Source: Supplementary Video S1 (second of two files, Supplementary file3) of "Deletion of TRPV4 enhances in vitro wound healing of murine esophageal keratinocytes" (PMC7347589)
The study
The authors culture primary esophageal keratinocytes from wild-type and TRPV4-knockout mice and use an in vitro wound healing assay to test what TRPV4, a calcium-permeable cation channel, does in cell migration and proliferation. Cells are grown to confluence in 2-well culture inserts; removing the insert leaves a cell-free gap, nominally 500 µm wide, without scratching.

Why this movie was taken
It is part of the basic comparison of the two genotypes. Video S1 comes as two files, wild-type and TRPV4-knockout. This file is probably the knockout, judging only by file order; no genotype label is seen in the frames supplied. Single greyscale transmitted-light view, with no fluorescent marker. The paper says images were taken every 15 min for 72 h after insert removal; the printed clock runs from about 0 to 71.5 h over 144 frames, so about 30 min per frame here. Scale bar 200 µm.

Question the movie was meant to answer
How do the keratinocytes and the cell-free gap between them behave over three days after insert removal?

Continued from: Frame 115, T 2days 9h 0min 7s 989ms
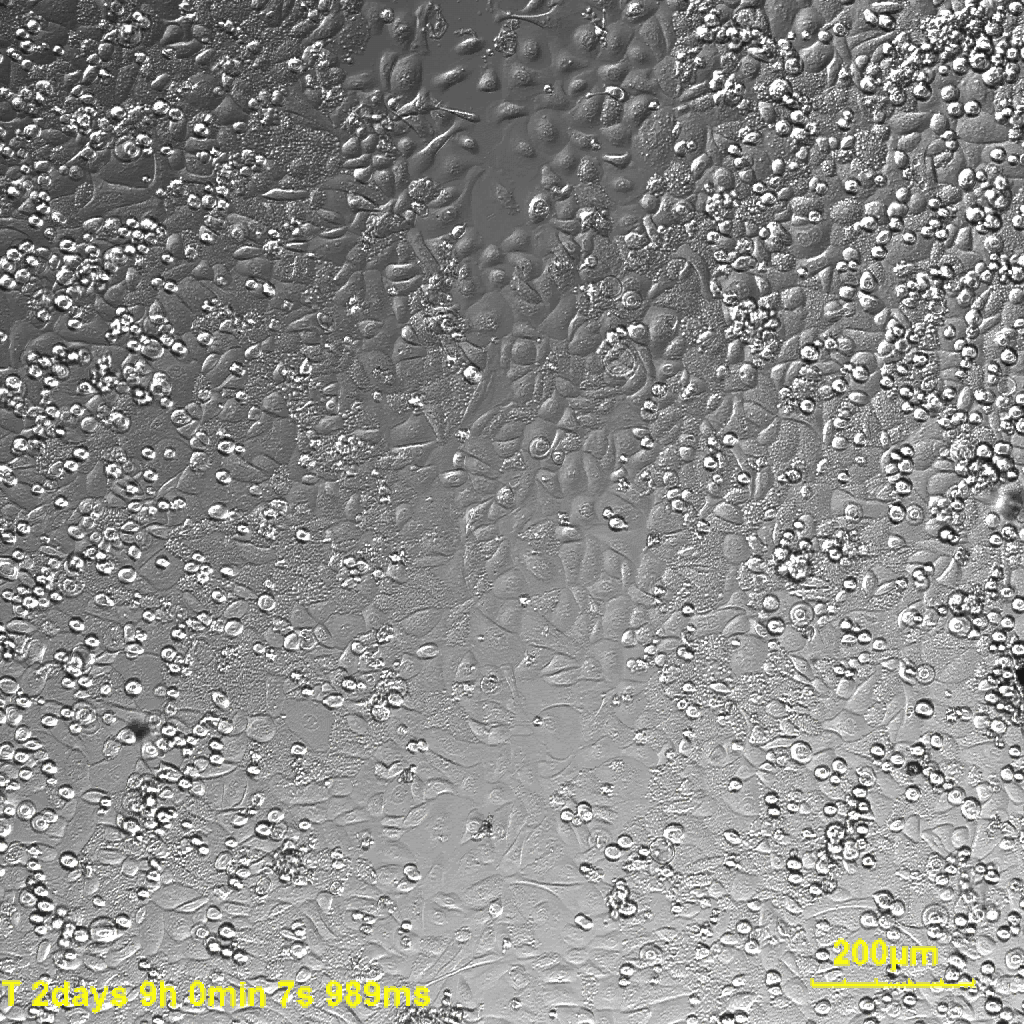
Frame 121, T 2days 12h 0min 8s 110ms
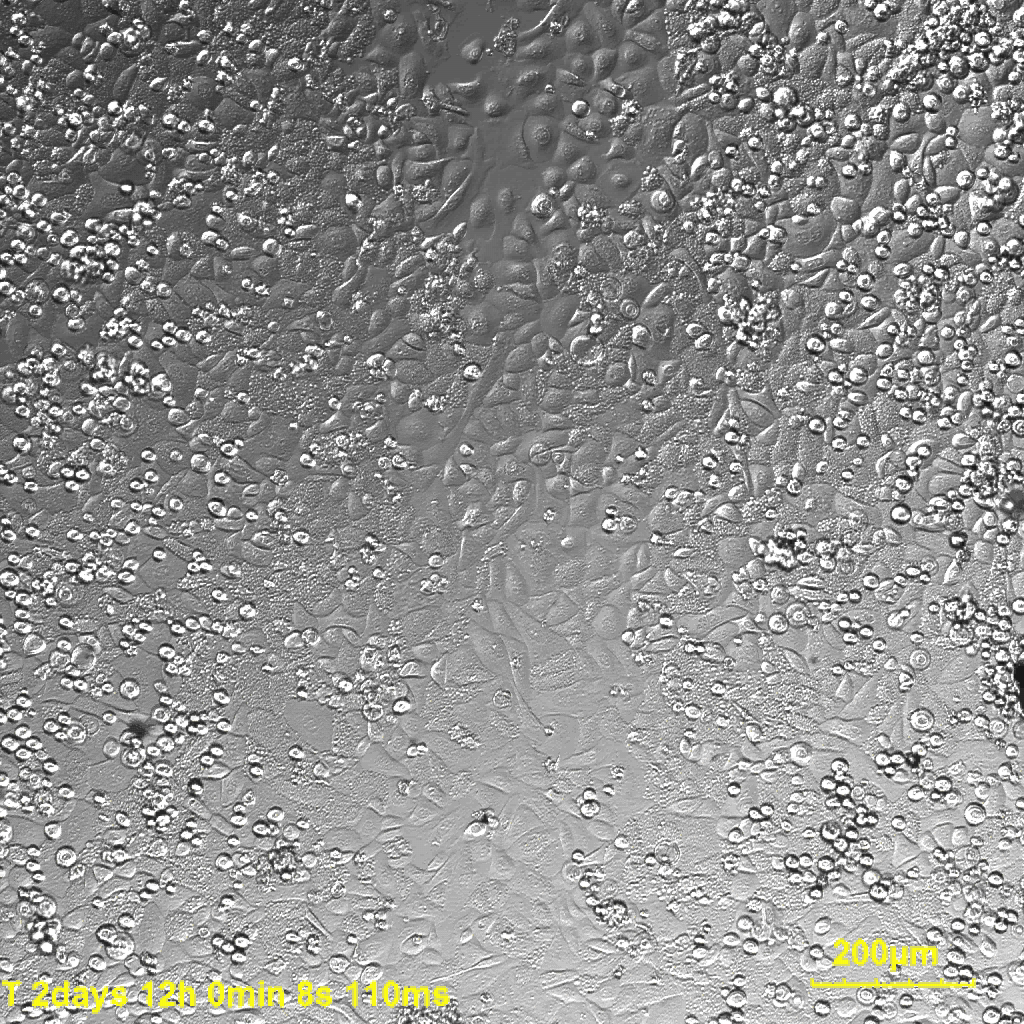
The keratinocytes are spreading and realigning in ground they already hold, and closure of the upper pocket has slowed to small gains. Cells on both sides of the pocket look broader, and a few shift inward, but a narrow strip of substrate stays open. The left cell's long process still holds its place, consistent with an anchor. Where the upper bridge meets the lower gap, several cells draw out along the gap, most clearly from about 59 h. As in the bridge earlier, they may be aligning because little free edge remains across it, though contact with neighbours could also guide them.

Division goes on despite this crowding. In the lowest part of the former gap, a cell rounds up at 58 h, is cleaved in two at 58.5 h and has flattened into the layer by 59 h. Near the left border, a large cell rounds up at 59.5 h and is replaced at 60 h by a bright, granular cluster, which could be mitosis or early breakdown. On the right of the pocket another cell is freshly rounded at 60 h.

In contrast, a long-lasting round cell deep in the right sheet widens by roughly a third and gains a smooth rim. It may be swelling as it dies, although flattening or a focus change could look similar.

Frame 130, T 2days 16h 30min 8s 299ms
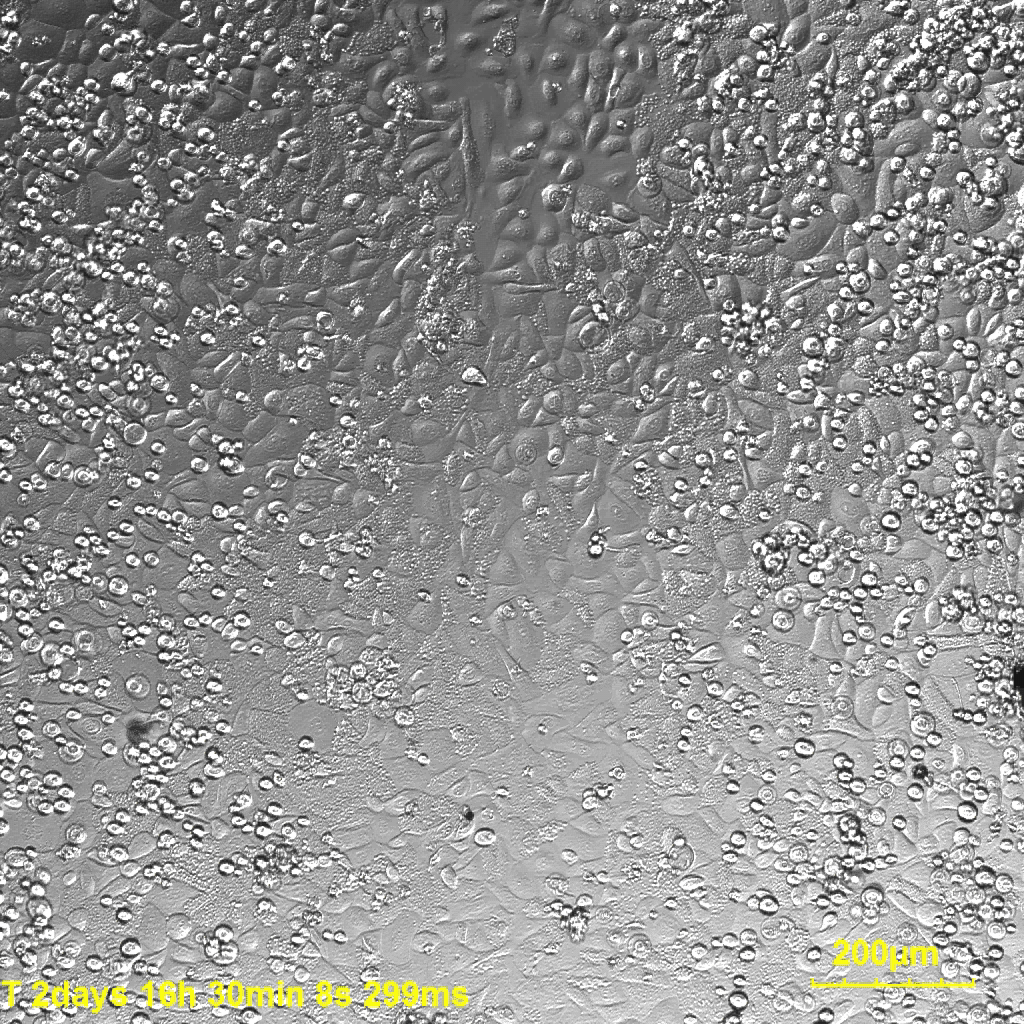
The keratinocytes are squeezing the upper pocket into a thinner slit, and those lining it turn along its edge instead of crawling straight across. From about 62 h a long, narrow shape lies along the left side of the slit, perhaps one stretched cell or two end to end. By about 63 h another spindle crosses its foot. Right-hand cells stand closer together opposite, partly because they multiply: the cell rounded at 60 h is two daughters at 60.5 h and both are spread by 61 h. A little substrate remains. Edge alignment may reflect tension along the border or crowding behind it; the image cannot separate these.

Where the bridge meets the lower gap, many long spindles give way to shorter, broader cells, and one cell divides there between 62.5 and 63.5 h. They are probably spreading for now into a more epithelial arrangement, although junctions remain unseen.

Deep in the right sheet, what appears to be the same rimmed round cell persists, supporting a non-mitotic state. The dark clump there opens into a ring, and left-sheet clusters loosen and mix. These are probably loosely attached cells shifting over the layer, still without any coordinated push toward closure.

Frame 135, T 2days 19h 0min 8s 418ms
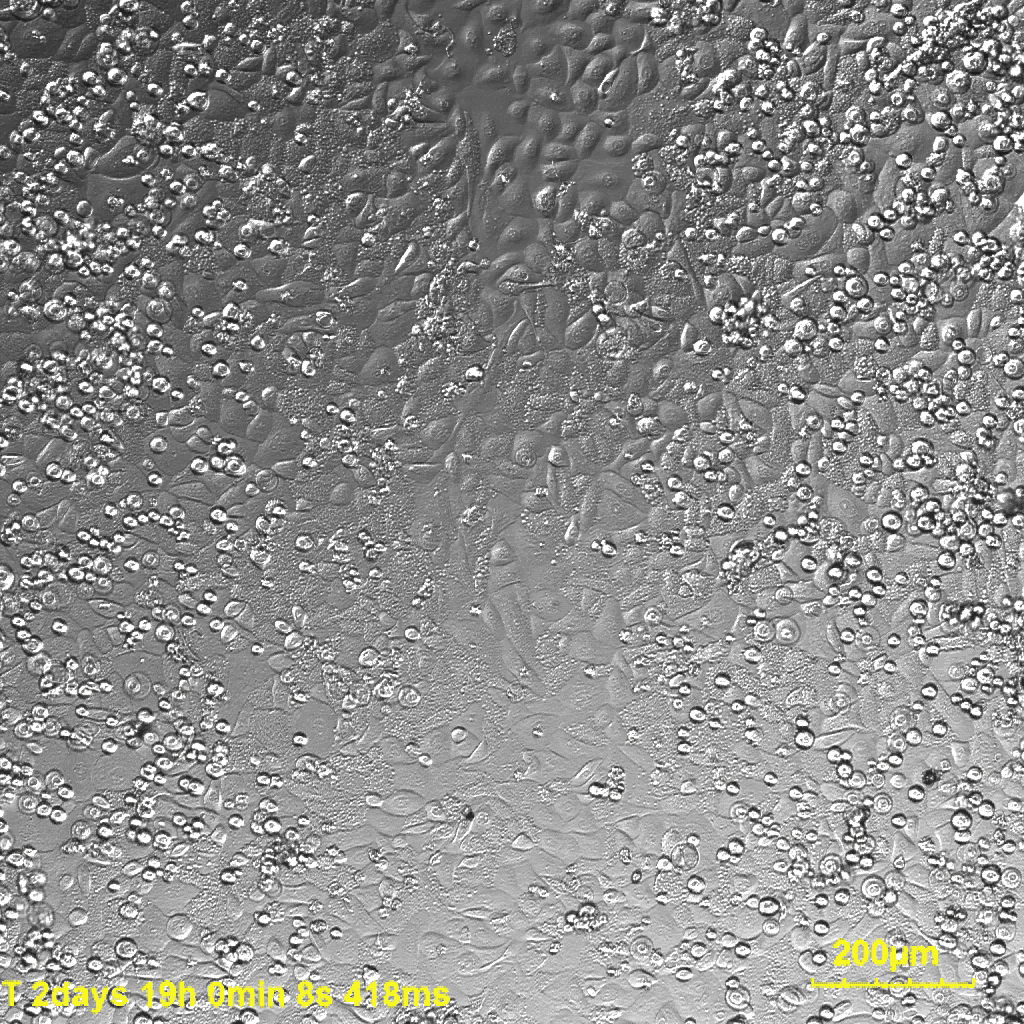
The keratinocytes are sealing the upper pocket from its ends as well as its sides, and now by dividing inside the slit itself. A narrow cell lying in the remaining strip rounds up at 65.5 h, is two joined daughters at 66 h, and these spread as separate cells by 67 h. More cells also occupy the top and foot of the slit, including a broad cell at its foot. A short strip of substrate persists between cells aligned along the left side and those crowded opposite, so closure there is nearly complete but slow.

Where the bridge meets the lower gap, several long cells lie along the former gap again, clearest from about 66 h, so the shorter, broader shapes of the previous hours were not a lasting settlement. Adhesions there are probably still turning over, perhaps because crowding from both sides leaves room mainly along the gap.

Deep in the right sheet, what appears to be the same row of three round cells pivots together without an evident division, which fits loosely attached cells. The ring-shaped clump breaks up, its compact remnant lying slightly nearer the gap, while left-sheet clusters bunch and reshuffle, so the interior still shows no common drive toward closure.

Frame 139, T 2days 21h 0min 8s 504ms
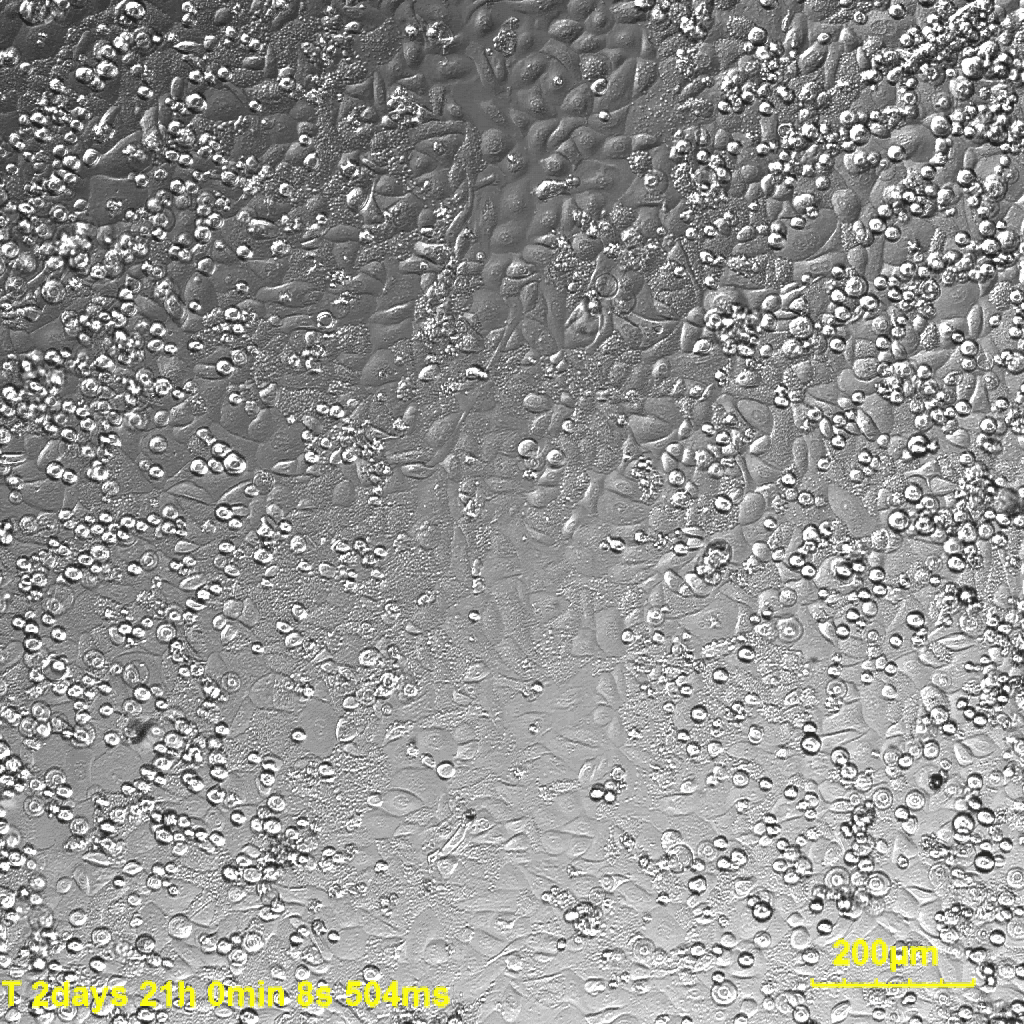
The keratinocytes have nearly stopped gaining ground and are mainly changing shape within the space they have covered. The slit left from the upper pocket is only slightly more crowded, and a little substrate probably still shows along its left side. Just below its foot, several cells draw out into long, narrow shapes that spread like a fan, clear by 68 h. They are probably still shifting their grip on the substrate and on each other, so the bridge has not settled into stable epithelium. Near the original left border, a teardrop-shaped cell stretches within about 30 minutes and then holds that shape, again without gaining ground.

In the lower part of the former gap, a cell round at 67 h has become two abutting halves with a shared boundary by 68 h, so division continues even where little free edge remains.

Deep in the right sheet, what appears to be the same row of three round cells drifts roughly 15 µm, mainly along the gap, without evident division. A large, partly granular cell now lies beside it, perhaps newly spread or blebbing. Left-sheet round-cell clusters keep reshuffling without common drift, so the interior still contributes no visible directed push.

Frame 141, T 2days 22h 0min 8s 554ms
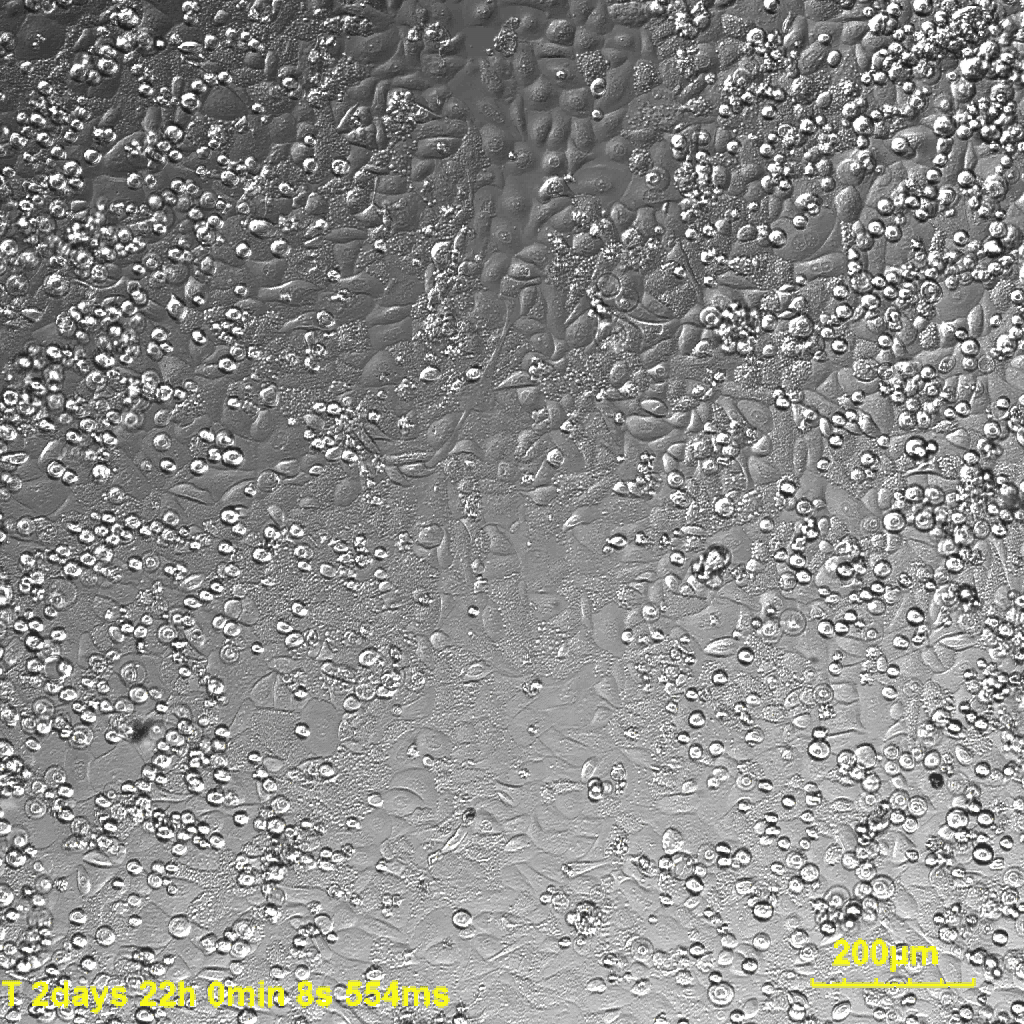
The keratinocytes hold their ground this hour, so the layer is remodelling rather than closing further. The remaining slit shows no clear gain, and the fan of long cells below its foot keeps nearly the same shape. These cells have probably reached a temporary balance between traction on the substrate and pull from their neighbours, with little free space left to crawl into. Cells are still added: in the lower gap, a cell round at 69 h is a pair at 69.5 h that has flattened into the layer by 70 h.

Deep in the right sheet, several cells change surface rather than position. The large granular cell loses its smooth outline and becomes a ragged, coarse patch. One of two flat neighbours nearby also turns granular, while the other contracts into a brighter, rimmed oval. Yet a third cell, closer to the gap, does the reverse and passes from granular to smooth and spindle-shaped. Cells changing in opposite directions in the same frames argue against a focus effect. Blebbing or ruffling of the surface could explain all of these; death is possible for individual cells but not shown. The row of three round cells barely shifts and still shows no division.

In the left sheet, a diagonal row of round cells bunches together, consistent with loosely held cells.

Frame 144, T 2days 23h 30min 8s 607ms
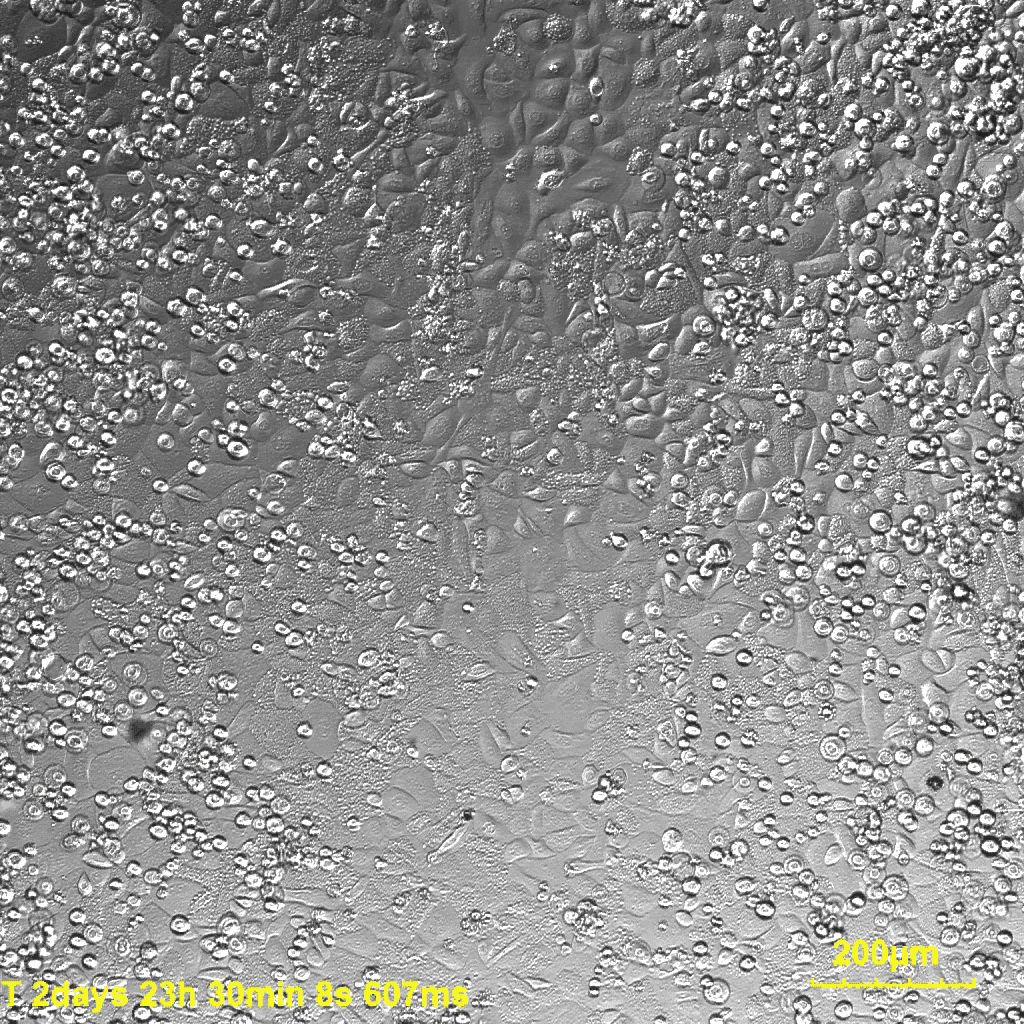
The keratinocytes end the recording almost closed but still remodelling. The former gap is mostly covered and gains little in these last 90 minutes, while a thin strip of substrate probably remains beside the upper pocket's left side. In the left sheet, a flat cell draws into a narrow spindle by 71 h without leaving its neighbours, so local adhesions are still turning over. On the right side of the covered gap, a close pair at 70 h, round half an hour earlier, has spread into two small adjoining cells by 71 h.

Deep in the right sheet, the ragged patch becomes a smooth, full-sized cell in the same place by 70.5 h, and the granular flat neighbour becomes smooth again too. This recovery argues against death and for a reversible change of the cell surface, such as blebbing. The rimmed oval rounds up beside a round cell that was already there, so this is not division. The row of three round cells drifts roughly 15 µm away from the gap, still undivided.

Over three days, loosely connected cells closed the gap by patchy crawling, and repeated divisions at the fronts and inside the gap added cells to the cover. How much each contributed was not separated. This file alone cannot show TRPV4's role.

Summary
Esophageal keratinocytes close a gap by gripping bare substrate with integrin adhesions, pulling with actin and loosening or remaking junctions with neighbours, while division adds cells. Here two cobblestone sheets began about 400 µm apart. Border cells hardly moved for about 4 h, then advanced patchily, as loose groups by 15 h and partly as single cells by 22 h. About half of the cell-free area was gone by 28 h, when thin spindles from both sides nearly touched in the upper middle. By 33 h they had bridged it, and by 38 h scattered individuals spanned the lower gap. These crossings filled in by about 45 h, leaving about 7% of the cell-free area, mainly the upper pocket, which narrowed to a broken strip by 57–60 h. Cells divided at the fronts from the first hours and inside the former gap throughout, including in the last slit at 65.5–66 h. By 71.5 h the gap was mostly covered, though a thin strip of substrate probably remained. Covered ground kept remodelling, often with cells lengthening along the former gap, and interior material drifted without a common direction.

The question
The movie answers the behavioural question largely. The straight, open gap at 0 h, the near-meeting at 28 h, the covered middle with an open upper pocket at 45.5 h, the narrow strip at 60 h and the almost covered field at 71.5 h show uneven but sustained closure by loosely connected, often individual cells. Migration and division both contribute: more than 20 cells at the fronts or within the gap can be followed from rounding to paired daughters, for example at 10, 30.5, 41, 43.5, 50 and 66 h. Their relative shares are not measured. In the companion file of Video S1, roughly half of the starting cell-free area is still open at 71.5 h. Neither movie carries a genotype label, but the authors' later review reports that TRPV4-knockout esophageal keratinocytes heal faster in vitro, with more proliferation and migration (PMC9099744), so this file is probably the knockout. One movie of each cannot prove the effect, and junctions, calcium and TRPV4 activity are not visible.

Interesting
1. Round cells become several times denser on the original sheets but stay sparser over the newly covered gap; in the lower part it holds roughly a third as many per area at 71.5 h. They accumulate in the companion file too, so this is not special to fast closure. Many persist for hours, unlike the roughly half-hour rounding of dividing cells. Shedding, death or differentiation in crowded, older regions could explain them. Live imaging with annexin V and a membrane-impermeant DNA dye, then keratin 13 staining, could separate these.

2. Cells cross as individuals, divide on the way and then often lie along the gap. Weak junctions may permit dispersal, free space may favour division, and crowding may guide alignment. The behaviour is fairly certain, the causes speculative. E-cadherin and desmoplakin imaging, a cell-cycle reporter and blocking division with mitomycin C would test them.

3. Late in the movie, some cells deep in the right sheet switch between smooth and granular outlines and back within 0.5–1.5 h, while neighbours in the same frames do not. Reversible blebbing is a plausible cause, and new daughters in the gap also look granular briefly. Confidence in the switching is good, in the cause low. Membrane and actin labels with fast confocal imaging would show whether the surface blebs.

